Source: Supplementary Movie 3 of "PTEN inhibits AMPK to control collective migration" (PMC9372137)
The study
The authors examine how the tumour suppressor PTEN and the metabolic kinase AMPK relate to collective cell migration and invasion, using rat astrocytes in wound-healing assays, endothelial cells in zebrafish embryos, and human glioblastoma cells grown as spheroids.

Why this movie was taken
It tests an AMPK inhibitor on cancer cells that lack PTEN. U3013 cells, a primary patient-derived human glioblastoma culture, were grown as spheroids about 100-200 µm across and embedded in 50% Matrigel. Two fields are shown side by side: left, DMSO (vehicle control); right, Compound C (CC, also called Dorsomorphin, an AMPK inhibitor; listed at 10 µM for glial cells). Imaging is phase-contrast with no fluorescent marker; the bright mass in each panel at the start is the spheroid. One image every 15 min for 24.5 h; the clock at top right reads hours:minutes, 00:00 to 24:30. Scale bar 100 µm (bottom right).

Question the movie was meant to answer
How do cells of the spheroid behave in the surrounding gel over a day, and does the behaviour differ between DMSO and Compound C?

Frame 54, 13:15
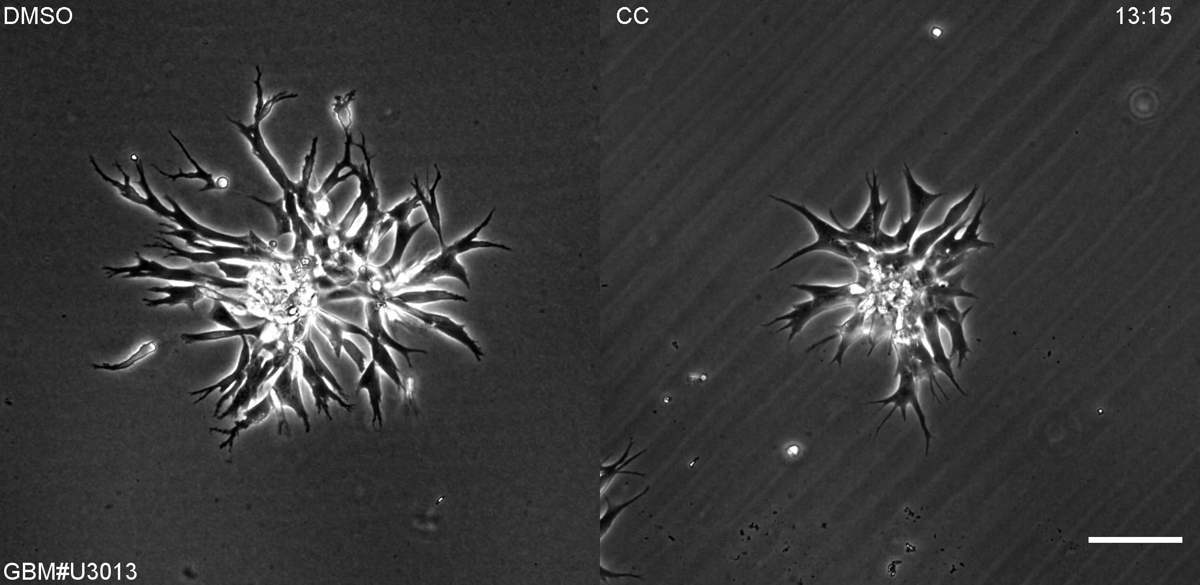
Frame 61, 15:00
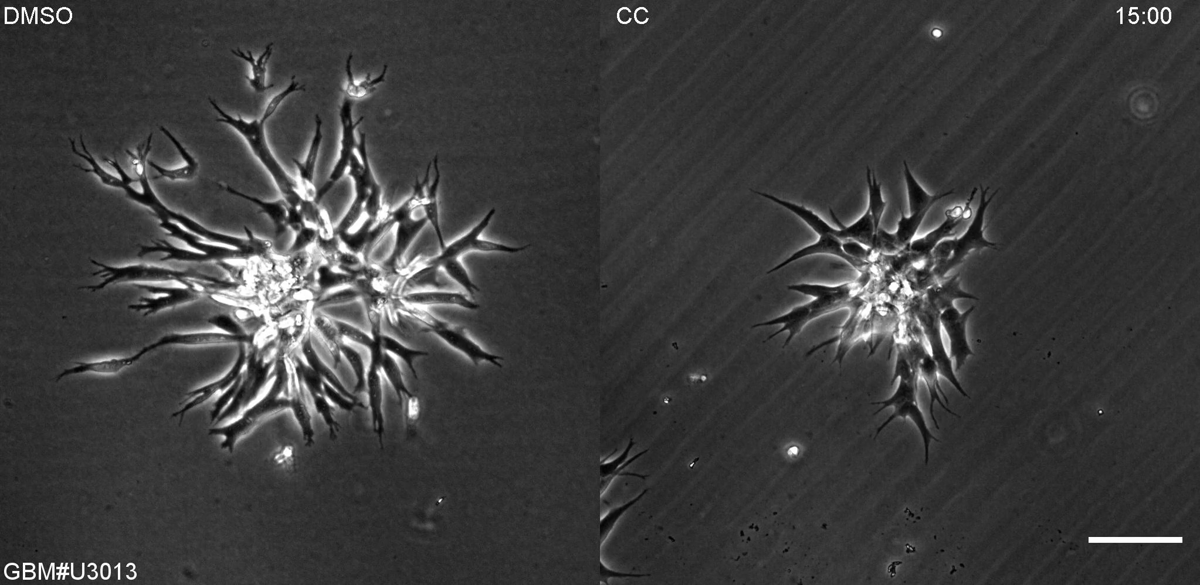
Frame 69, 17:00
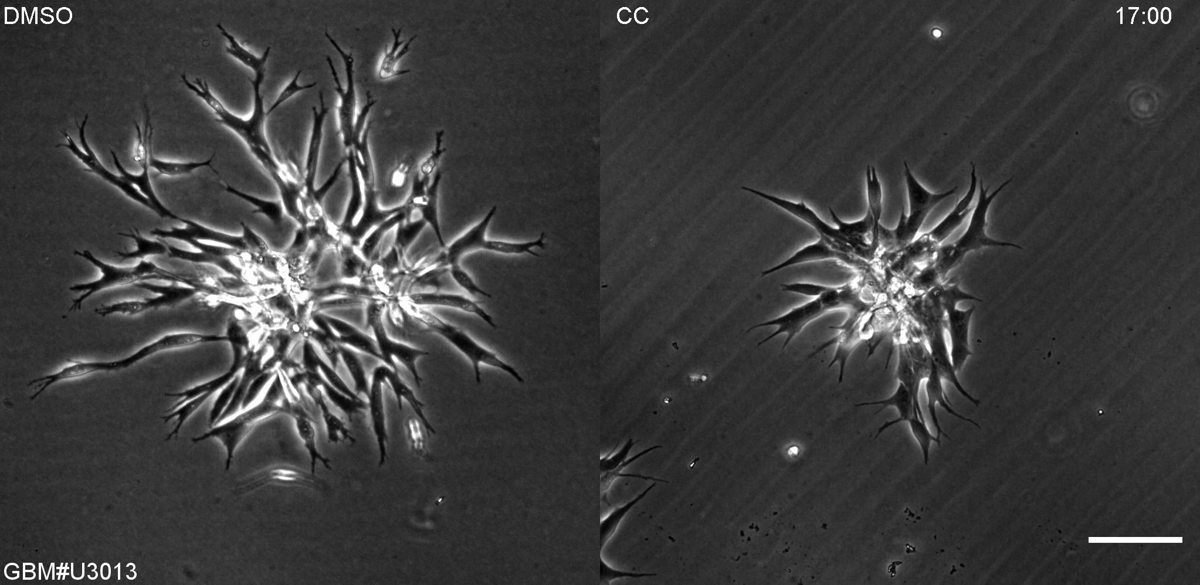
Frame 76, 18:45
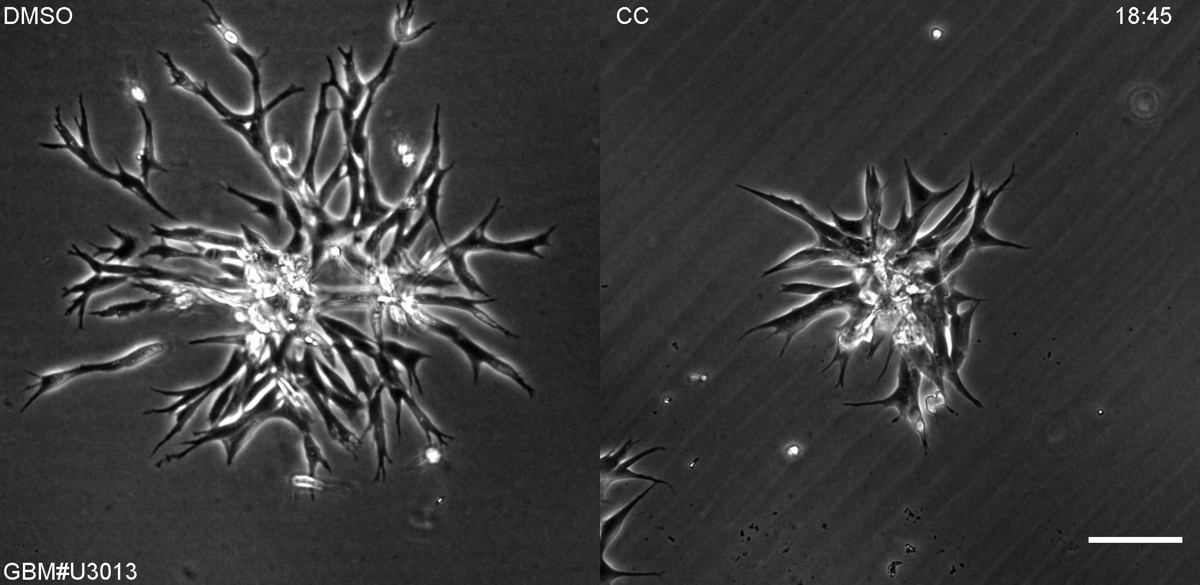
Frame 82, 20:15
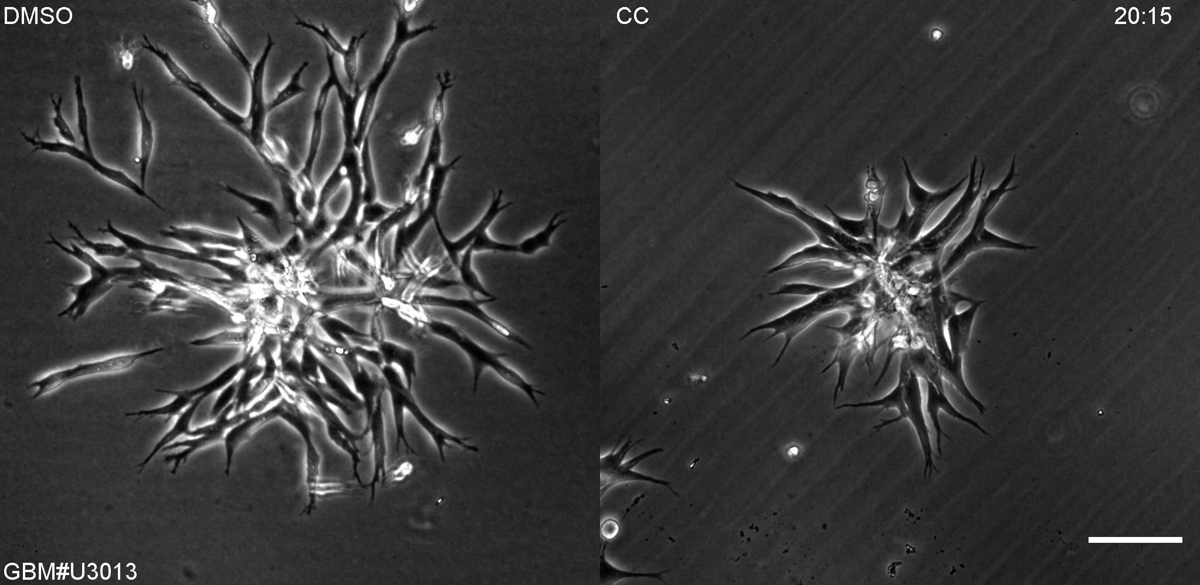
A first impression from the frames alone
An invading cell grips an embedded particle and drags it back toward the spheroid. Seen: the particle stays put for about 11 h. Around 11:45 a thin forward process reaches it. It then shifts along the strand toward the spheroid, roughly 20-30 µm by about 15:00, and afterwards stays beside cells there while they reshape. The notes ignore it. Inference: a front that is growing outward also pulls inward, so the particle acts as an accidental traction reporter. Displacement becomes obvious only near contact, so deformation may be local, or the particle may have been torn from the gel or taken onto the cell surface.

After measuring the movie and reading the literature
Tumour cell arm grabs and drags a particle
In one event, a human brain tumour cell crawling outward through gel sent out a thin arm that reached a speck, stopped, and reeled it about 25 micrometres back toward the tumour mass, and the speck stayed near its new place to the end of the movie.

What cannot be tested comes first: this is one event, in one spheroid, without marker, inhibitor or depth information. Mechanism and any link to AMPK are untested.

As the DMSO spheroid spreads, one upper-left leader strand meets a small bright particle. The first reader's account holds in the pixels. The particle does not move for about nine and a half hours (SD 0.2 µm or less). From about 10:30 a thin process grows straight toward it. At 11:30-11:45 they meet, the process stops advancing and shortens, and the particle goes with it: 16 µm in under an hour, about 0.3 µm/min, toward the spheroid. At 12:30 the process becomes faint and the particle springs back about 3 µm. The process re-forms and the haul resumes, reaching 26-27 µm by 14:00. A cell body then crowds the particle and the track is approximate for five hours; afterwards it rests beside a spindle cell, 22-24 µm from its origin, to the end.

It is neither drift nor an identity swap. Of 22 specks in the field at the start, only this one makes such a step. Most sharp debris moves under 0.8 px, and blurred objects about 60 µm away about 1 px or less, while the particle moves 15 px.

So a cell at an outward-moving front also pulls inward. That the particle reports gel traction is only partly supported. For it: the spring-back, and a second speck, at the lower left, which shifts about 2.4 px inward as another protrusion comes near without visible contact and then largely returns, as an elastic gel would. Against it: the particle's neighbours barely moved, it showed no earlier creep, and it did not return. I think it was handled individually, torn loose or dragged along an interface, on top of small elastic strain; very local yielding of the gel is not excluded. Uptake is unlikely, because it is left behind.

The other movies are flat wound assays and cannot test it. In the part of the Compound C panel I viewed closely no particle was gripped, but none was clearly contacted.

The paper measures invasion distance and speed; Fig. 5 and Supplementary Fig. 5 show no particle or matrix pulling. The principle is known: breast and oral cancer spheroids use 'prehensile' protrusions to pull collagen and particles inward by myosin II at similar rates (PMC10605924), and glioblastoma spheroids pull collagen inward collectively (PMC7192581). New is the setting, and a local, lasting grip-slip-regrip, n = 1. A bead experiment with faster imaging and myosin II block would decide.

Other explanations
1. Local, mostly irreversible gel deformation with the particle still embedded (about 35%). For: spring-back then lasting 22-24 µm offset, and the second speck shows gel can be strained without contact. Against: that strain is only about 2 µm and largely reversible, and adjacent texture hardly moves, though texture may come from other planes or the plate. Not excluded.
2. Uptake or phagocytosis (about 5%). For: handling of one particle. Against: in frames 71-99 it sits beside the cell and is left behind.
3. Stage or focus shift, or a swapped object: excluded through frame 58 by static debris and continuity; a swap during frames 59-70 is very unlikely but the track there is poor.
4. Broad inward contraction of the gel: weak separate signal. Five blurred DMSO objects shift 2.5-8 px toward the spheroid over hours, most sharp debris does not; Compound C objects also reach 2-3 px, and defocus can shift blurred images. Not established, and it cannot give a 16 µm step in under an hour.

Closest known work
PMC10605924 (opened): nearest. Breast and oral cancer spheroids send out 30-100 µm 'prehensile' protrusions that attach to collagen and pull it, with fiduciary particles, toward the spheroid by myosin II while cells go outward; extension and retraction 21-25 µm/h. Same: inward pulling by thin protrusions at an outward front, particle as marker, similar rate (19 µm/h here). Differs: collagen I with bulk inward flow and a basement membrane. Left as new: PTEN-null patient glioblastoma in 50% Matrigel, one particle hauled almost alone with slip and regrip, n = 1.
PMC7192581 (opened): U87 and A172 glioblastoma spheroids in collagen with beads; collective radially inward deformation, not a single protrusion.
PMC13768457 (opened): MDA-MB-231 spheroids in basement-membrane-type matrix; landmarks move inward at about 2-47 µm/h, some when protrusions emerge nearby. Breast cells, long range.
PMC3316584 (opened): 3D bead traction around single cells in collagen.
PMC7374753 (fibroblast lateral protrusions engaging fibres): search result only, not opened.

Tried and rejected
Stage drift as cause (rejected). Field-wide gel strain at the time of the pull (rejected above about 1 px). Uptake into a cell (not seen). Centroid tracking after frame 59 (unreliable near the bright cell; replaced by template matching seeded by eye, itself weak, correlation 0.4-0.7, in frames 60-69). First search for blurred debris returned nothing because of thresholds; repeated in a check. Slow inward drift of blurred DMSO objects: seen, not claimed. My first draft said all sharp debris moved under 0.4 px; wrong, one speck moves about 2.4 px and returns. No clear second grab found.

